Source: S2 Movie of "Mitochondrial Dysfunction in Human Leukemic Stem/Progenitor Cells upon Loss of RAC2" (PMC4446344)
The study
The authors lower RAC1 or RAC2 with short hairpin RNAs in human blood stem/progenitor cells carrying the BCR-ABL oncogene, follow growth, survival and mitochondria, and use tagged RAC1 and RAC2 in leukemic cell lines to look for binding partners and to see where each protein is.

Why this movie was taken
It belongs to a pair of movies comparing GFP-tagged RAC1 and GFP-tagged RAC2 in TF-1 cells, a human erythroleukemic line grown in suspension. Cells were transduced with a lentivirus and sorted for GFP. The movie has no caption; from the order in the text this one should be GFP-RAC2, but that is not stated. It is a single greyscale panel, taken to be the GFP signal (brighter means more tagged protein). There are 55 frames. Frame interval, scale and imaging set-up are not given, nor is it stated that the frames are a time series, although the cells in the first and last frames differ in position and shape.

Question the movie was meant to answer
Where in the cell is the tagged RAC protein, and does its distribution change over the frames?

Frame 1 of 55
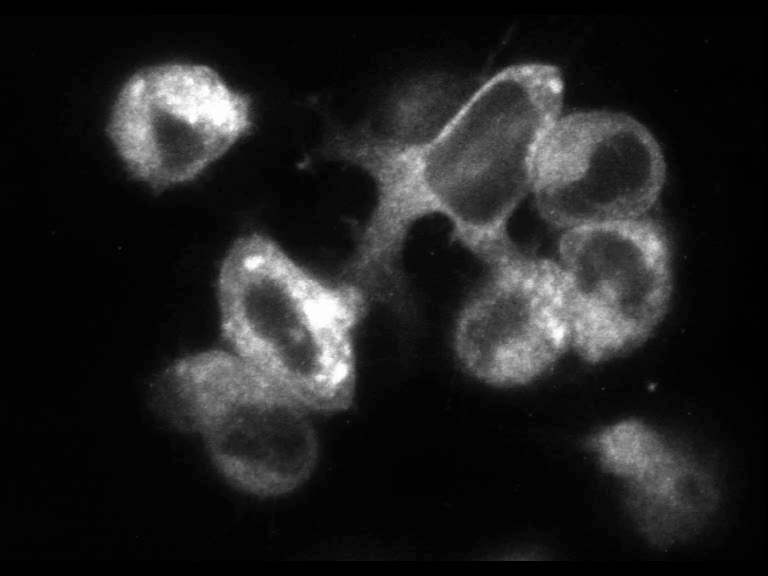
These TF-1 leukemic cells carry a GFP-tagged RAC, probably RAC2, a small GTPase that switches between GDP- and GTP-bound states to control actin, adhesion and the NADPH oxidase. In other blood cells, a lipid tail anchors RAC to membranes, while RhoGDI masks the tail and holds a reserve in the cytosol. RAC1's tail is strongly basic and favours the plasma membrane; RAC2's is less so, leaving more of it in the cytosol and on internal membranes. The movie asks which pool dominates in living cells, and whether it shifts.

At the start, most tagged protein lies in the cytoplasm, and the nuclei stand out as dimmer ovals or indented shapes. The cytoplasmic pool is uneven: several cells concentrate it beside the nucleus, one within a nuclear indentation, and a few hold very bright patches. These suggest internal membranes, perhaps Golgi, endosomes or mitochondria, although thicker cytoplasm could contribute and no organelle marker is shown. No cell has a clear, continuous plasma-membrane rim; the bright edge around the largest nucleus may simply be squeezed cytoplasm. That cell sends broad, RAC-containing extensions toward its neighbours, so it is apparently attached and spread, while others remain rounded in contact. One frame cannot show RAC activity or movement.

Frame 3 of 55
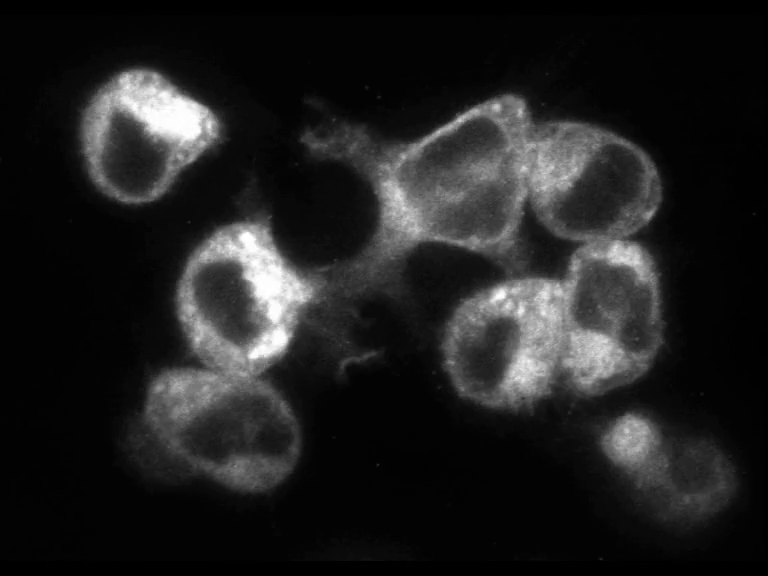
The leukemic cells reshape and shift while their main RAC store stays internal. Neighbours move by different amounts and in different directions, which supports a true time series rather than a focal series. In the isolated cell and the brightest cell, tagged RAC stays concentrated on one side of the nucleus, next to the pointed or protruding part of the cell. The brightest cell's separate patches now form a nearly continuous, lumpy band there. The cells of the lower right-hand pair also show distinct pools beside their nuclei. This persistence favours organelle-rich cytoplasm near the centrosome, probably Golgi and endosomes, over a chance thick spot, but a focus change may sharpen the contrast.

The spread cell's body becomes broader and less elongated, and its link to the rounded cell below fades. Its other arms persist with an irregular tip, and a thin, curved fold stands beyond the margin of the lower arm, perhaps a membrane ruffle. Actin remodelling probably drives these changes. The fold is brighter than the faint arm around it, as doubled membrane would be, but the arms carry no strong RAC enrichment and no lasting plasma-membrane recruitment is evident. Local RAC activation could still occur without visible accumulation.

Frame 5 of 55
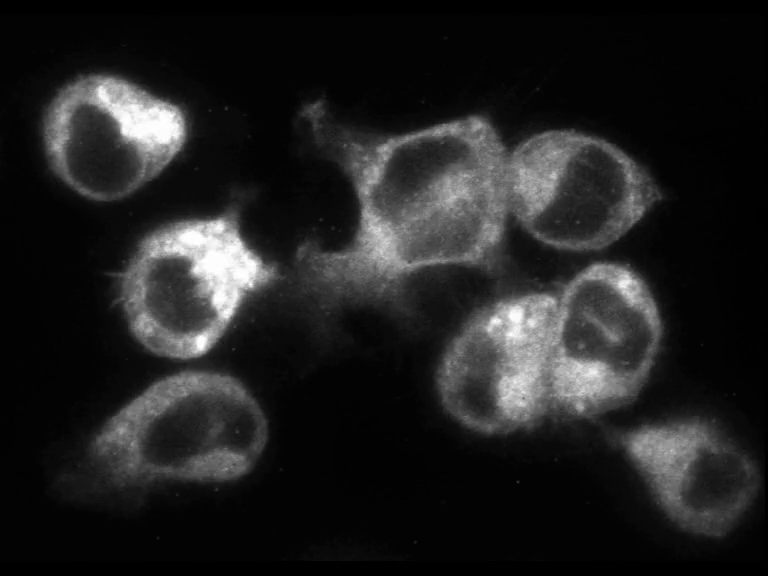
The cells loosen their contacts while tagged RAC stays beside the nucleus. The brightest cell pulls away from the rounded cell below and from the spread cell's lower arm, which now ends in a blunt, irregular tip. Its lower RAC patch shrinks as the rest gathers into a lumpy mass against an indented nucleus, as organelles clustered around a centrosome would. Fine spikes on its far side may be filopodia or retraction fibres.

The lowest right-hand cell becomes a teardrop, with its RAC pool toward the pointed end. However, the spread cell's right-hand neighbour grows a point opposite its main pool, so the earlier link between pool and protrusion is not general. The streak within one paired cell's nucleus is probably cytoplasm in a nuclear fold.

The spread and brightest cells curve around a round, dark, cell-sized gap, perhaps an untagged cell that shapes their arms. No sustained plasma-membrane enrichment appears, even where contacts break.

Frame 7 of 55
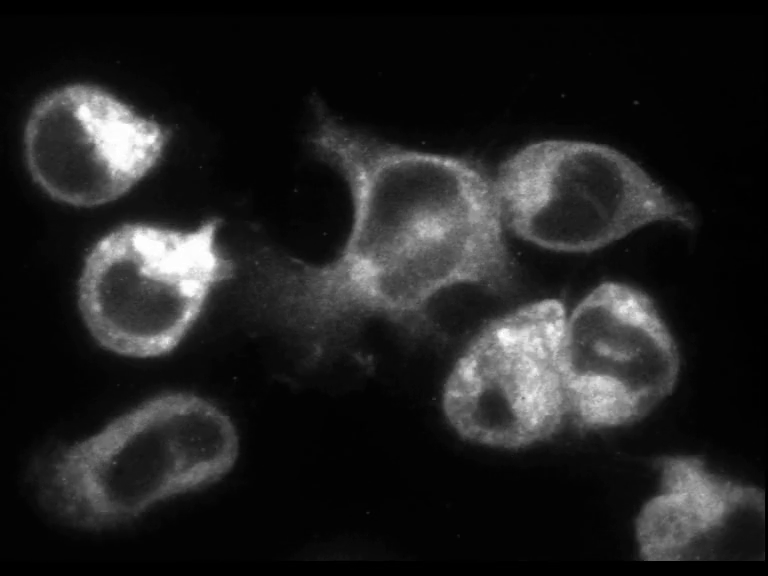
The two brightest cells crawl away from the spread cell with their RAC-rich cytoplasm trailing. Both shift outward over successive frames, and the dense pool and pointed side lie behind the nucleus. In migrating leukocytes, the centrosome and Golgi often sit at the rear, so this fits an organelle-associated store; the points are probably trailing tails rather than leading edges. Other neighbours move differently, arguing against stage drift.

The spread cell now reaches toward them with a broad, dim sheet bearing small, irregular flecks along its lower margin, perhaps ruffles or folds. RAC signal is low there, as expected of thin cytoplasm, so activity cannot be judged from brightness. The right-hand neighbour lengthens its point while its main pool stays on the opposite side of the nucleus.

The paired cell's intranuclear streak opens into a small loop, supporting a cytoplasm-filled nuclear fold. The lower-left cell elongates and its nucleus becomes constricted, still without sustained RAC enrichment at the plasma membrane.

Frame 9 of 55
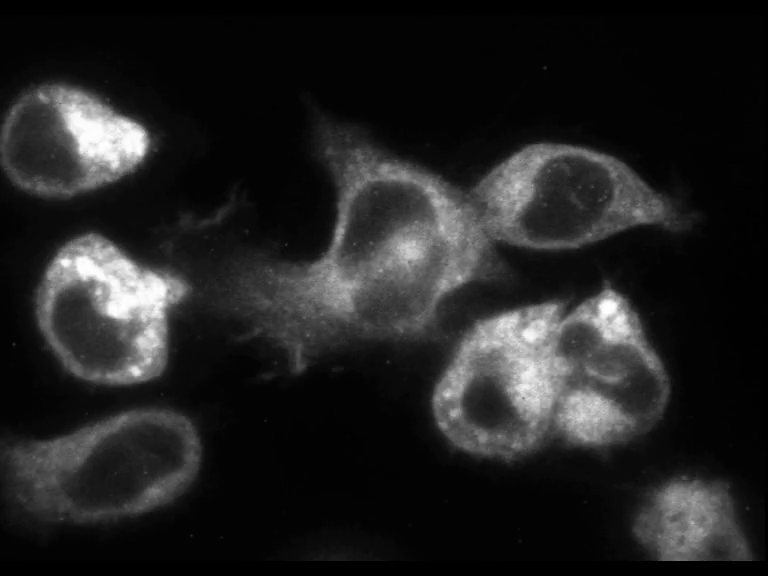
The spread cell pushes its sheet further toward the departing brightest cell, and the sheet's margins fold into thin, curved ridges on both sides. These support the earlier guess of membrane ruffles, the actin-rich folds that RAC drives in many cells. The ridges look brighter than the sheet, but doubled membrane could do that without RAC recruitment. The cell's nucleus shifts the same way, so the sheet is probably a leading edge; its right-hand neighbour is drawn into a spindle, perhaps because their contact still holds.

The brightest cell keeps moving outward as its pointed tail retracts and a blunt knob replaces it. Its RAC pool becomes lumpier and curls into the nuclear indentation, as organelles around a centrosome might, although focus could contribute. The lower-left cell moves outward with its broad cytoplasm ahead of the nucleus, so a rear position is not general; its nuclear constriction relaxes, showing that deformation was transient. No cell gains a sustained plasma-membrane rim.

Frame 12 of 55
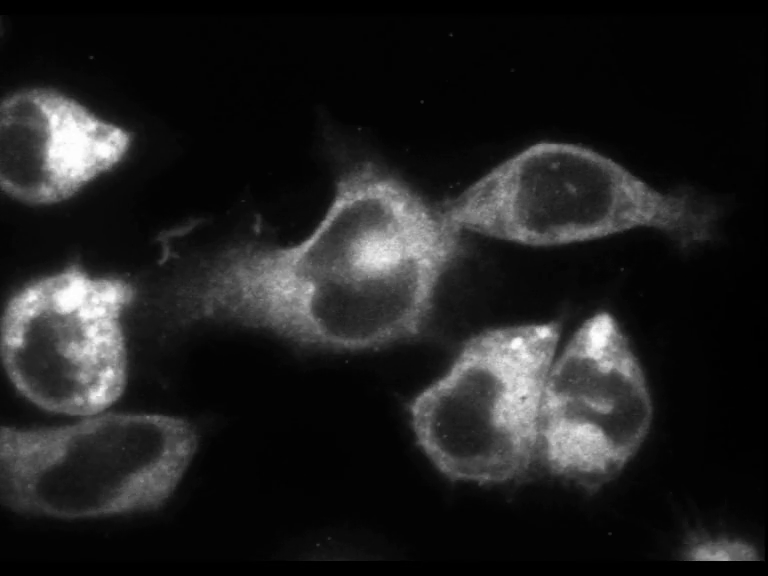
The spread cell keeps remaking the folds at the margin of its sheet: the lower ridges are gone by frame 11, and new curved ones stand on the upper margin at frame 12. This rapid turnover supports actin-driven ruffles over fixed fibres, but no RAC build-up lasts there. As its nucleus shifts toward the sheet, RAC brightens in a deepening indentation, probably an organelle-rich centre like its neighbours', although focus may contribute.

The brightest cell keeps travelling outward and settles against the lower-left cell, so a contact lost by frame 5 is made again. Its continuous RAC mass meanwhile breaks into patches spread around the nucleus. A membrane-bound pool could scatter this way if the organelles disperse or the cell turns.

The right-hand neighbour stretches between a thin neck at the spread cell and a dim, ragged fan at its far tip. Its one-sided pool thins into both ends, so that asymmetry was temporary. The lowest right-hand cell leaves with fine spikes behind it, probably retraction fibres.

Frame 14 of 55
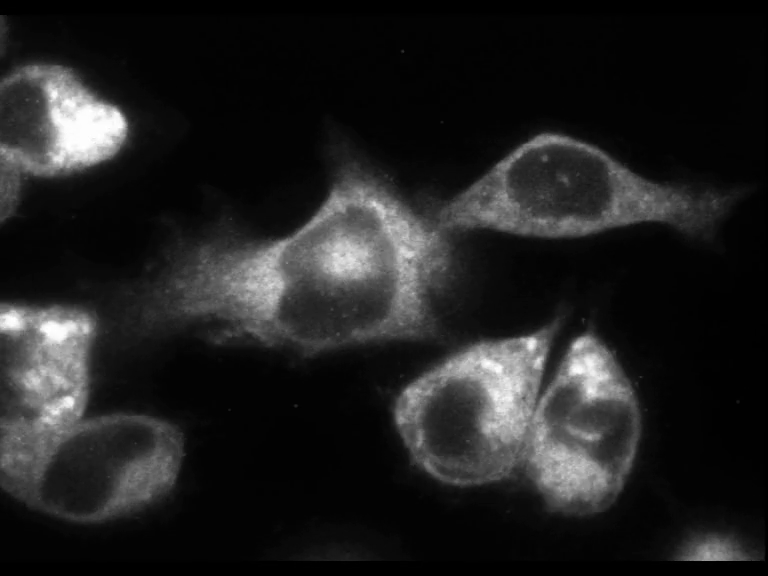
The spread cell keeps crawling toward its sheet as it dismantles the folds there: the upper ridges shrink to one small fork at frame 13 and vanish by frame 14, when a ragged fold appears on the lower margin nearer the body. Folding thus moves around the edge, as expected of actin ruffles, and no RAC stays behind. The cell's central RAC pool now lies inside a nearly complete nuclear outline, so the "deepening indentation" is better read as organelle-rich cytoplasm in a deep fold, or above or below the nucleus.

The isolated cell draws its pointed tail into a blunt, RAC-rich rear, which supports tail retraction. The brightest cell moves outward with a flattened trailing side, keeping its separate patches. The lower-left cell rounds up, and its nucleus bends around a modest RAC pool, another transient deformation.

The right-hand neighbour extends its far fan into points, still dim. RAC stays mainly internal despite all this reshaping.

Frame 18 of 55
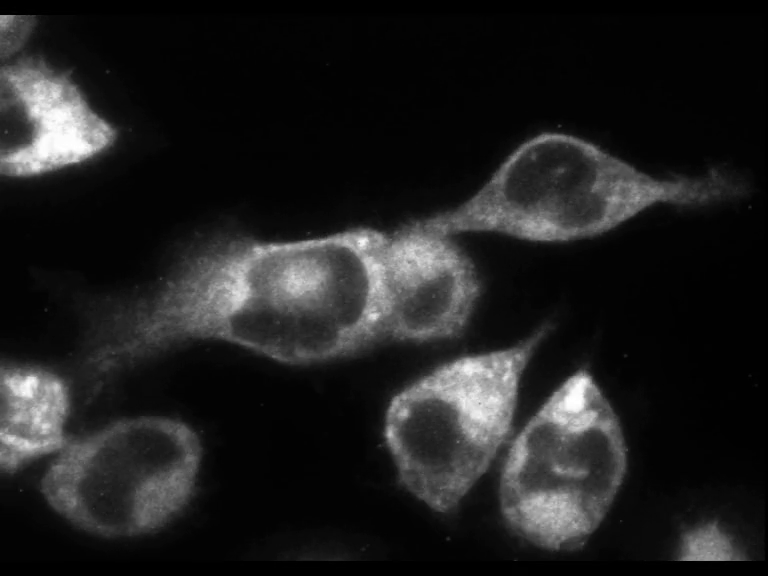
The spread cell pulls in its upper arm as it crawls toward its sheet, and a second, smaller cell body appears behind it. This body begins as a blurred bulge at frames 15–16, then shows its own RAC-poor nucleus at frames 17–18. It was probably a cell lying over or under the spread cell, now uncovered or coming into focus; a lobe of a multinucleate cell is possible, but no mitotic rounding or cleavage is seen. The right-hand neighbour's neck runs to this body, so the contact I assigned to the spread cell may belong to the smaller one.

That neighbour's far fan collapses into a narrow process while RAC-rich cytoplasm fills a new nuclear indentation. The paired cells part and taper; one concentrates RAC in its pointed end, probably on crowded organelles, while the other shows small peripheral spots, possibly vesicles or ruffles.

The lower-left cell stops moving outward at about frame 15 and begins to edge inward, while the brightest cell goes on leaving the field. Pulled both ways, their contact narrows to a small neck by frame 18. Even these separations bring no lasting membrane rim.

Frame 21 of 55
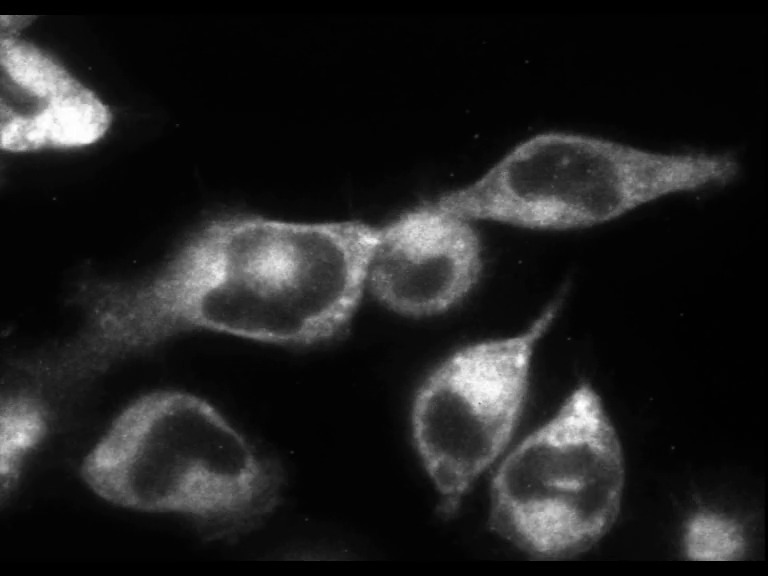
The smaller body now separates from the spread cell, which makes a neighbouring cell far likelier than a lobe of one multinucleate cell. Its rounded outline clears until only a narrow contact remains, and its nucleus bends into a crescent around a RAC-rich pool. The right-hand neighbour's neck ends on this cell now, and perhaps did while it lay hidden.

The lower-left cell breaks its contact with the brightest cell, which thins to a strand at frame 19 and is gone at frame 20. It was already edging inward, so losing the contact did not set its direction, but it moves roughly three times faster per frame around the release. A ragged fan grows from its leading side from frame 19, probably a lamellipodium. Both its own pull and relief from the neighbour's drag could explain the speed. The fan stays dim, while RAC collects in a nuclear indentation facing it.

The teardrop-shaped paired cell shifts toward its thin process, whose tip advances, while its opposite end stays put and pinches into a knob. The process is therefore probably growing, not a passive tail. Most of its small peripheral spots fade, and RAC remains chiefly internal.

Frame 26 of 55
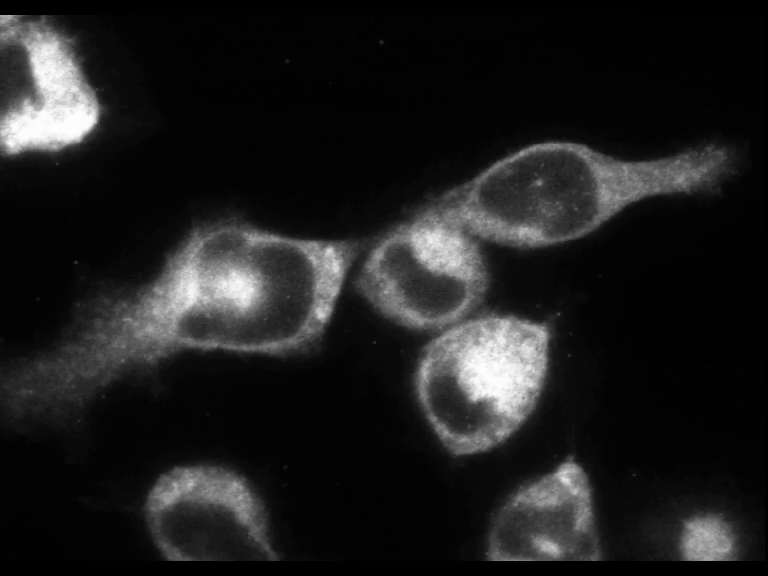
The teardrop-shaped cell draws in its thin process and rounds up, leaving only a short point by frame 25. I had read that process as probably growing; it was at most a transient protrusion. The knob at the opposite end is also absorbed, and the cell body shifts up against the smaller round cell. Its RAC-rich mass broadens and indents the nucleus into a crescent, as crowded perinuclear organelles could when cytoplasm is pulled back toward the centre, although rounding also thickens the cell.

The spread cell keeps its dim sheet extended while its rear link to the smaller cell narrows to a faint thread, probably by rear contraction. The right-hand neighbour's nuclear indentation relaxes to a smooth oval, so that deformation too was temporary.

The lower-left cell moves off toward its former fan with RAC-rich cytoplasm now behind the nucleus. The other paired cell moves away with its RAC-rich point trailing. No lasting membrane recruitment accompanies these changes.

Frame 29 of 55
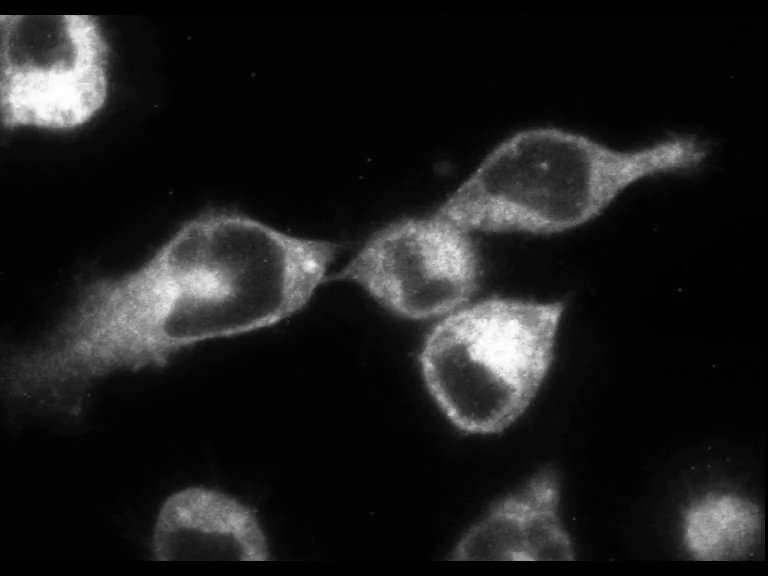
The spread cell pulls its body forward, and its nucleus shifts toward the sheet while the rear narrows to a point. The smaller cell is drawn into a matching point where the two meet, so their contact probably still holds and bears tension; the link has not yet broken.

The spread cell's central RAC pool now joins the cytoplasm behind the sheet through an open gap, making the nucleus C-shaped. This favours the original indentation reading over my frame 14 alternative of material above or below the nucleus. An organelle-rich centre facing the leading side is likely, though unmarked. A compact RAC spot also appears in the rear point, possibly clustered vesicles.

The teardrop cell's nucleus refills from a crescent to a fuller oval as its RAC mass retreats, while the right-hand neighbour shortens its far process. The isolated cell, once heading outward, now shifts slightly back into the field and rounds its former point. Its RAC-rich mass lies along two sides of the nucleus and no longer marks a clear rear. The sheet and contact points still gain no distinct membrane rim.

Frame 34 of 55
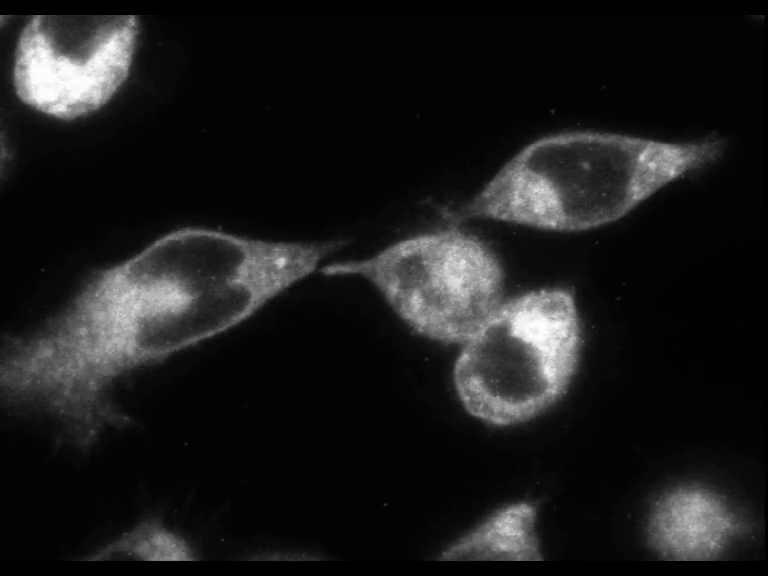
The small round cell is losing its contacts on two sides. Its junction with the right-hand neighbour thins by frame 31 and opens by frame 33, leaving faint wisps, probably retraction fibres. Toward the spread cell, its point thins into a thread. By frame 34 the thread has a brighter, blunt end beside the spread cell's tapered rear, and only a faint signal bridges them. The adhesion is probably under tension and either still joined by a strand near the detection limit or on the point of slipping. The spread cell also sends a second, fine process past the junction, so the link is between overlapping processes. As the small cell's contacts weaken, its nuclear outline blurs under RAC-rich cytoplasm, probably because the cell rounds and thickens, with focus contributing.

The spread cell's nucleus gains a second indentation from the rear, narrowing it between two cytoplasmic pools. The right-hand neighbour shortens its far process into a tapered spindle, with RAC at both ends and a renewed nuclear indentation. The teardrop cell blunts its point as its pool condenses beside the nucleus. The detachment sites show no lasting RAC build-up.

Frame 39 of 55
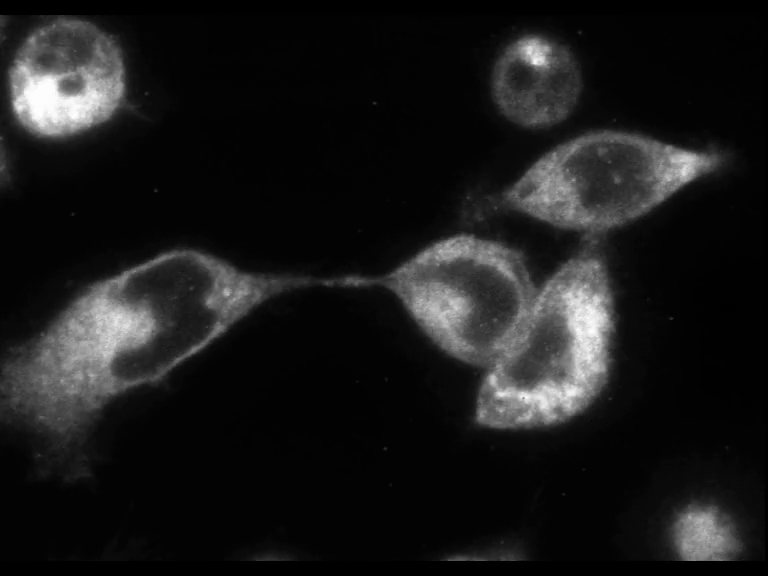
The spread cell and the small round cell stay tethered while they move apart. Their link is faintest at about frame 35, is plainer from frame 37, and by frame 39 a thin, continuous strand spans a wider gap. It is probably a contact between two tapered processes, stretched as the cells separate, with no strong RAC enrichment. The small cell's nucleus reappears from frame 37 as a crescent around a RAC-rich pool, so the blurring there was temporary, from cell shape or focus.

The teardrop cell grows a dim, ragged protrusion from frame 36 that reaches the right-hand neighbour by frames 38–39, a new contact. Its RAC-rich cytoplasm, with bright spots that may be vesicles, spreads from one side around the base of the nucleus, suggesting organelles rearrange as it repolarises.

A smooth, round cell enters from frame 35, with RAC in a cap at one side. It is only about two-thirds as wide as the rounded bright cell and holds small dark bodies that could be vacuoles or nuclear lobes. It shows no protrusions, so it is probably loosely attached, and it may be shrunken or unhealthy. Its internal pool does not require spreading, but it may not represent the crawling cells.

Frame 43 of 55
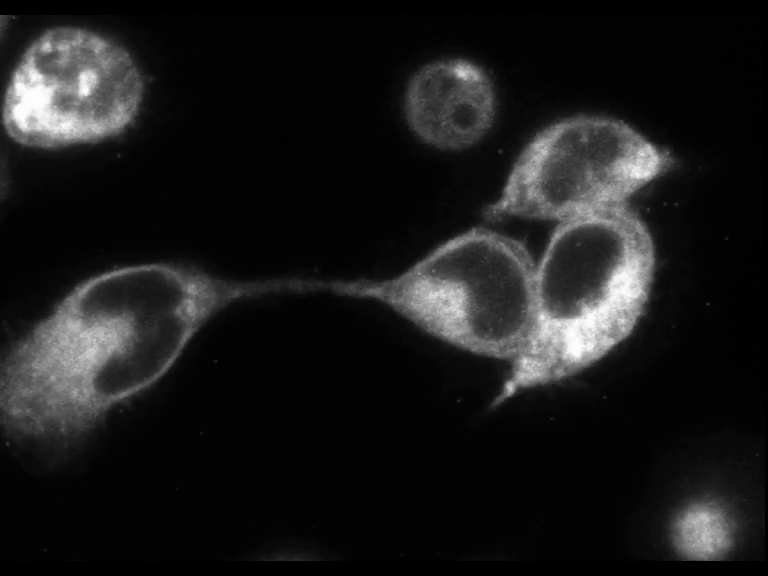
The teardrop cell has turned its new contact into a direction of travel. Its narrow bridge to the right-hand neighbour widens by frame 41 into a broad interface. The nucleus shifts toward that side, leaving most tagged RAC behind it, and the rear draws out into a thin tail by frame 43. This is the leukocyte-like arrangement of an organelle-rich store behind the nucleus. The bright spot at the tail's base could be vesicles or bunched membrane. The neighbour shortens and bends under this contact, but the interface shows no RAC enrichment beyond adjoining cytoplasm.

The tether still joins the small round cell to the spread cell and lengthens by about a third as they separate, so it yields without breaking. The small cell's RAC pool faces it, in a nuclear indentation.

The loosely attached round cell drifts while its RAC cap and dark inclusions change place from frame to frame. The whole cell is probably rolling, so the change need not mean the protein relocated.

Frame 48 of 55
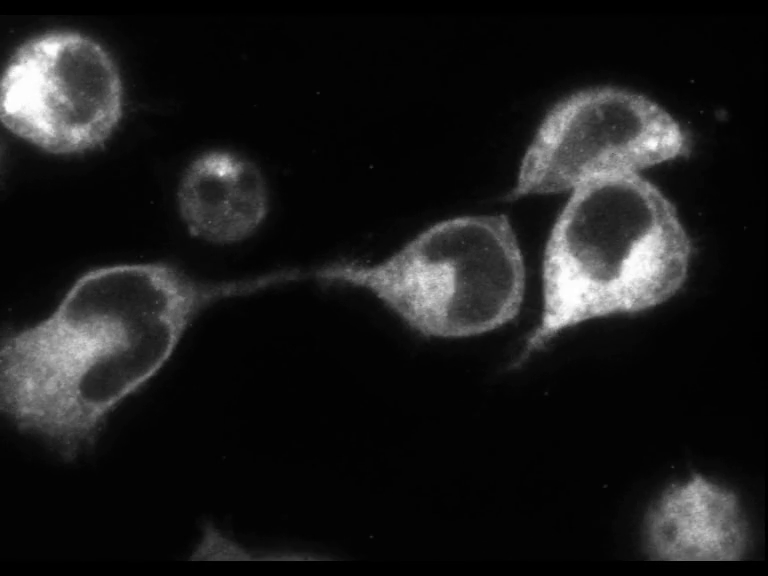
The teardrop cell pulls away from the small round cell while staying joined to the right-hand neighbour. The flattened contact between teardrop and small round cell narrows to a thin seam by frame 47 and is a clear gap at frame 48. The separated edges show only thin cytoplasm around the nuclei, so losing this adhesion brings no visible RAC to the membrane. The teardrop cell's tail shortens, then lengthens again as it leaves, probably stretched from a lingering attachment. Its RAC mass condenses between tail and nucleus, which becomes indented there, as a crowded organelle cluster could do. The right-hand neighbour's near tip meets the small round cell's edge at frames 46–47, and only a faint strand remains between them at frame 48, a brief contact.

The tether still holds but stops lengthening. The small cell's side thickens into a ragged process meeting a thinner strand from the spread cell, which supports contact between two processes.

The loosely attached round cell drifts more than two of its own diameters while its RAC cap keeps roughly the same orientation, weakening my rolling interpretation. The bright rounded cell at the far edge now shows a clear nucleus beside a RAC-rich crescent; turning or focus could explain this.

